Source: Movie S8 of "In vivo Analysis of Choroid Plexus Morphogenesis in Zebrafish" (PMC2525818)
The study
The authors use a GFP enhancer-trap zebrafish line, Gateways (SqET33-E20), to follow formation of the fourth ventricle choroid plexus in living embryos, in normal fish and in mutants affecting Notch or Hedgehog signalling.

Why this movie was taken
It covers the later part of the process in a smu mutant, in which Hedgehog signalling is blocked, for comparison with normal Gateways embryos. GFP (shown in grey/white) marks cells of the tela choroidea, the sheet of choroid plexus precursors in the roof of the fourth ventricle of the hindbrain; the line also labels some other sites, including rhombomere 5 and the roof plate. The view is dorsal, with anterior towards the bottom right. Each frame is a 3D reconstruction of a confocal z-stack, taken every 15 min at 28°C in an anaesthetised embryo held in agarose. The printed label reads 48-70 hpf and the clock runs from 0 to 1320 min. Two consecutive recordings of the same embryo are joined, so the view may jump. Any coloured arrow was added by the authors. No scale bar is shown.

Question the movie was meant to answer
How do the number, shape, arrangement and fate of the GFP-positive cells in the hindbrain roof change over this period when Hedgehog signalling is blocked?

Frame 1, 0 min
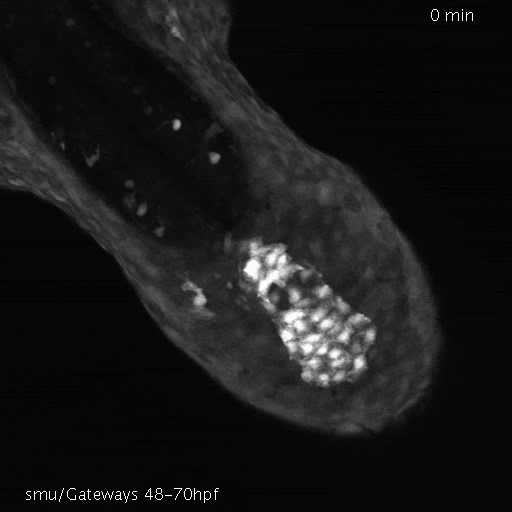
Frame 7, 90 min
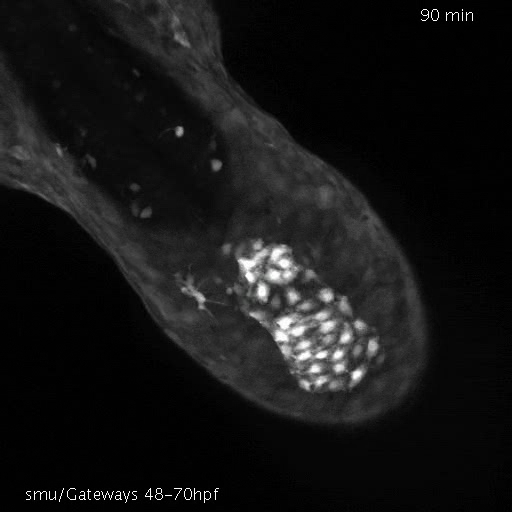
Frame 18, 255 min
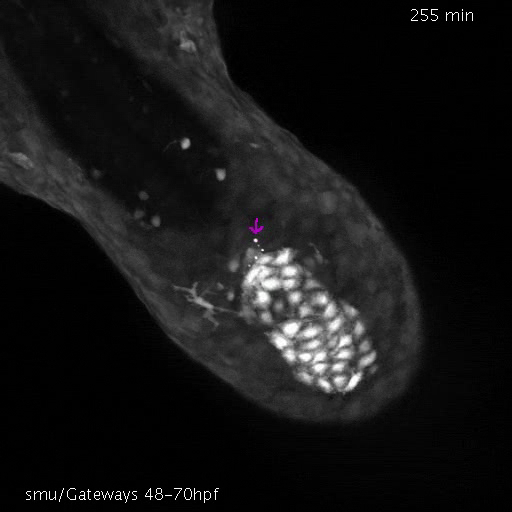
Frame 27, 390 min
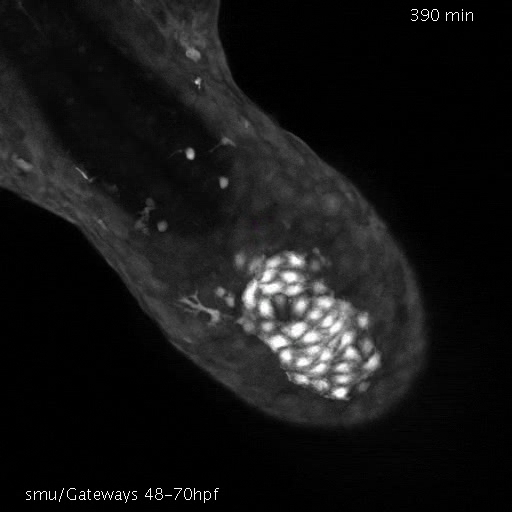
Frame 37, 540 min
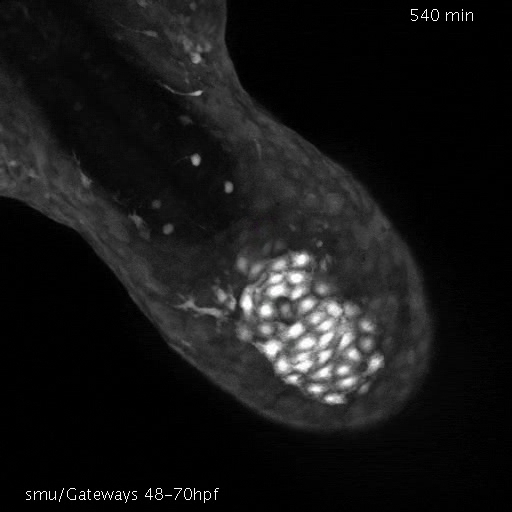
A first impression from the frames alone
The late split into two domains may be prefigured at the start. At 0 min a zone of dim cells already separates a regular anterior array from a bright, irregular posterior group. From about 930 min the dense anterior block forms, and its edge lies just in front of the region that held the dim pocket. The two groups also behave differently in between: anterior cells align in rows, while posterior cells form a ring and arcs. The mutant sheet may therefore hold two populations that differ in origin or adhesion, so that only one compacts on time. Origin from different rhombomeres is a guess. The match of the two boundaries is judged by eye, because cells rearrange and were not tracked throughout.

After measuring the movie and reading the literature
Early dim zone marks the late block's limit
In one Hedgehog-blocked fish embryo, the late bright mass of choroid plexus precursors formed from cells in front of an early dim zone and had barely crossed it by the end, but nothing shows that the two sides are different kinds of cell.

The hindbrain roof carries a sheet of choroid plexus precursors that pulls together into a compact organ. The first reader proposed that, without Hedgehog signalling, a dim zone present at the start foretells a late split, and that the two sides are different populations. The decisive tests of the second idea, lineage or adhesion labels and more embryos, cannot be run on these films.

The first idea holds for the end point in this one embryo. At 0 min a dim strip separates a bright posterior clump from an anterior array. Cells followed by optical flow kept their front-to-back order (rank correlation 0.99). By the last frame the large bright block held 20 of 24 cells from in front of the strip, 1 of 5 from inside it and 0 of 7 from behind it (counted). A cut at the strip classified cells as well as the best straight line at any angle.

Several results weaken this. When the block first appears, near frame 68, it is an oblique band of 13 of the 24 anterior cells, and the strip predicts it hardly better than chance. Two bright anterior cells beside the strip join late, and four front cells never do. The block is defined by brightness and connection, so dim and separate cells are excluded partly by definition. Posterior cells also brighten into a smaller mass, and on brightness alone front and back did not differ (AUC 0.51-0.54). Posterior tracking is the weakest.

Nothing here identifies two populations. Dim cells brighten, and both sides condense. Neighbours in the strip move apart while anterior ones approach, but that rests on four pairs.

The normal embryo also condenses from several cores, which arise from the brightest cells and largely merge. Normal sheets at 29-38 hpf show anterior and posterior groups with a sparse join, and the early smu film has a thin junction that fills in. Another smu embryo shows a waist (Fig S2K); another shows no clear gap (Fig S3K).

The source text reports a narrow, less compact mutant plexus without this link. The nearest paper opened describes precursors spread over rhombomeres 2-6 and distinct subsets, without a Hedgehog mutant.

My reading, an inference, is that an unmixed sheet condenses from its crowded parts and stalls at a thin join that normal embryos also have. Why the join stays thin is untested, and piling up cannot be told from GFP brightening.

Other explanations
1. Two populations differing in origin or adhesion (about 12%). For: the block respects the zone (1 of 5 dim, 0 of 7 posterior cells); stretched junction (n = 4 edges); dumbbell-shaped smu sheet in Fig S2K. Against: posterior group also condenses; dim cells brighten; 4 of 24 anterior cells stay out; Fig S3K shows no clear gap. Needed and not available: lineage and adhesion labels, more embryos.
2. Local hole from cell death or a non-expressing cell (about 13%). For: persistent dim cell 35 at the ring's centre; smu cells fragment according to the paper, including near the junction in S7. Against: no causal death seen; the zone predates the film.
3. Projection, clipping or contrast as the whole explanation (about 5%). For: 3D projection with adjusted contrast; piling up and GFP brightening cannot be separated, and block edge is defined by brightness. Against: cells are followed into the block; frame 42 nearly repeats 41 (difference 0.15 v about 2.2) with no signal step.

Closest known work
Nearest: PMC2528000 (Bill et al. 2008, opened by passages). Same: coalescing plexus precursors; says Gateways cells start spread over rhombomeres 2-6 and that distinct subsets build the plexus. Differs: no Hedgehog mutant and no early zone linked to a late edge. PMC2525818 (source, opened): same movie, without this link. PMC4226144 (Henson et al. 2014, opened by passages): cells come from rhombomeres and from the spinal cord side and brighten as they coalesce; no smu. Not opened: PMC6395062 (roof epithelium origin), PMC3335071 (mouse Gdf7 lineage). Left as new: only the tracked link, in one smu embryo, between an early dim zone and the limit of the late anterior block.

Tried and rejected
First-draft claim that the late edge misses the dim zone by a cell row: rejected for frames 76-89 after counting cells by their measured position; it holds only for the block's start near frame 68. A-P position against a simple brightness threshold (AUC 0.51-0.54): does not isolate the anterior block. Posterior tracks 1/37 and 20/25 are unreliable, so 0 of 7 posterior cells is a minimum-quality count. Wild-type tracking crosses a contrast jump near frame 23, so its later AUCs are less secure.

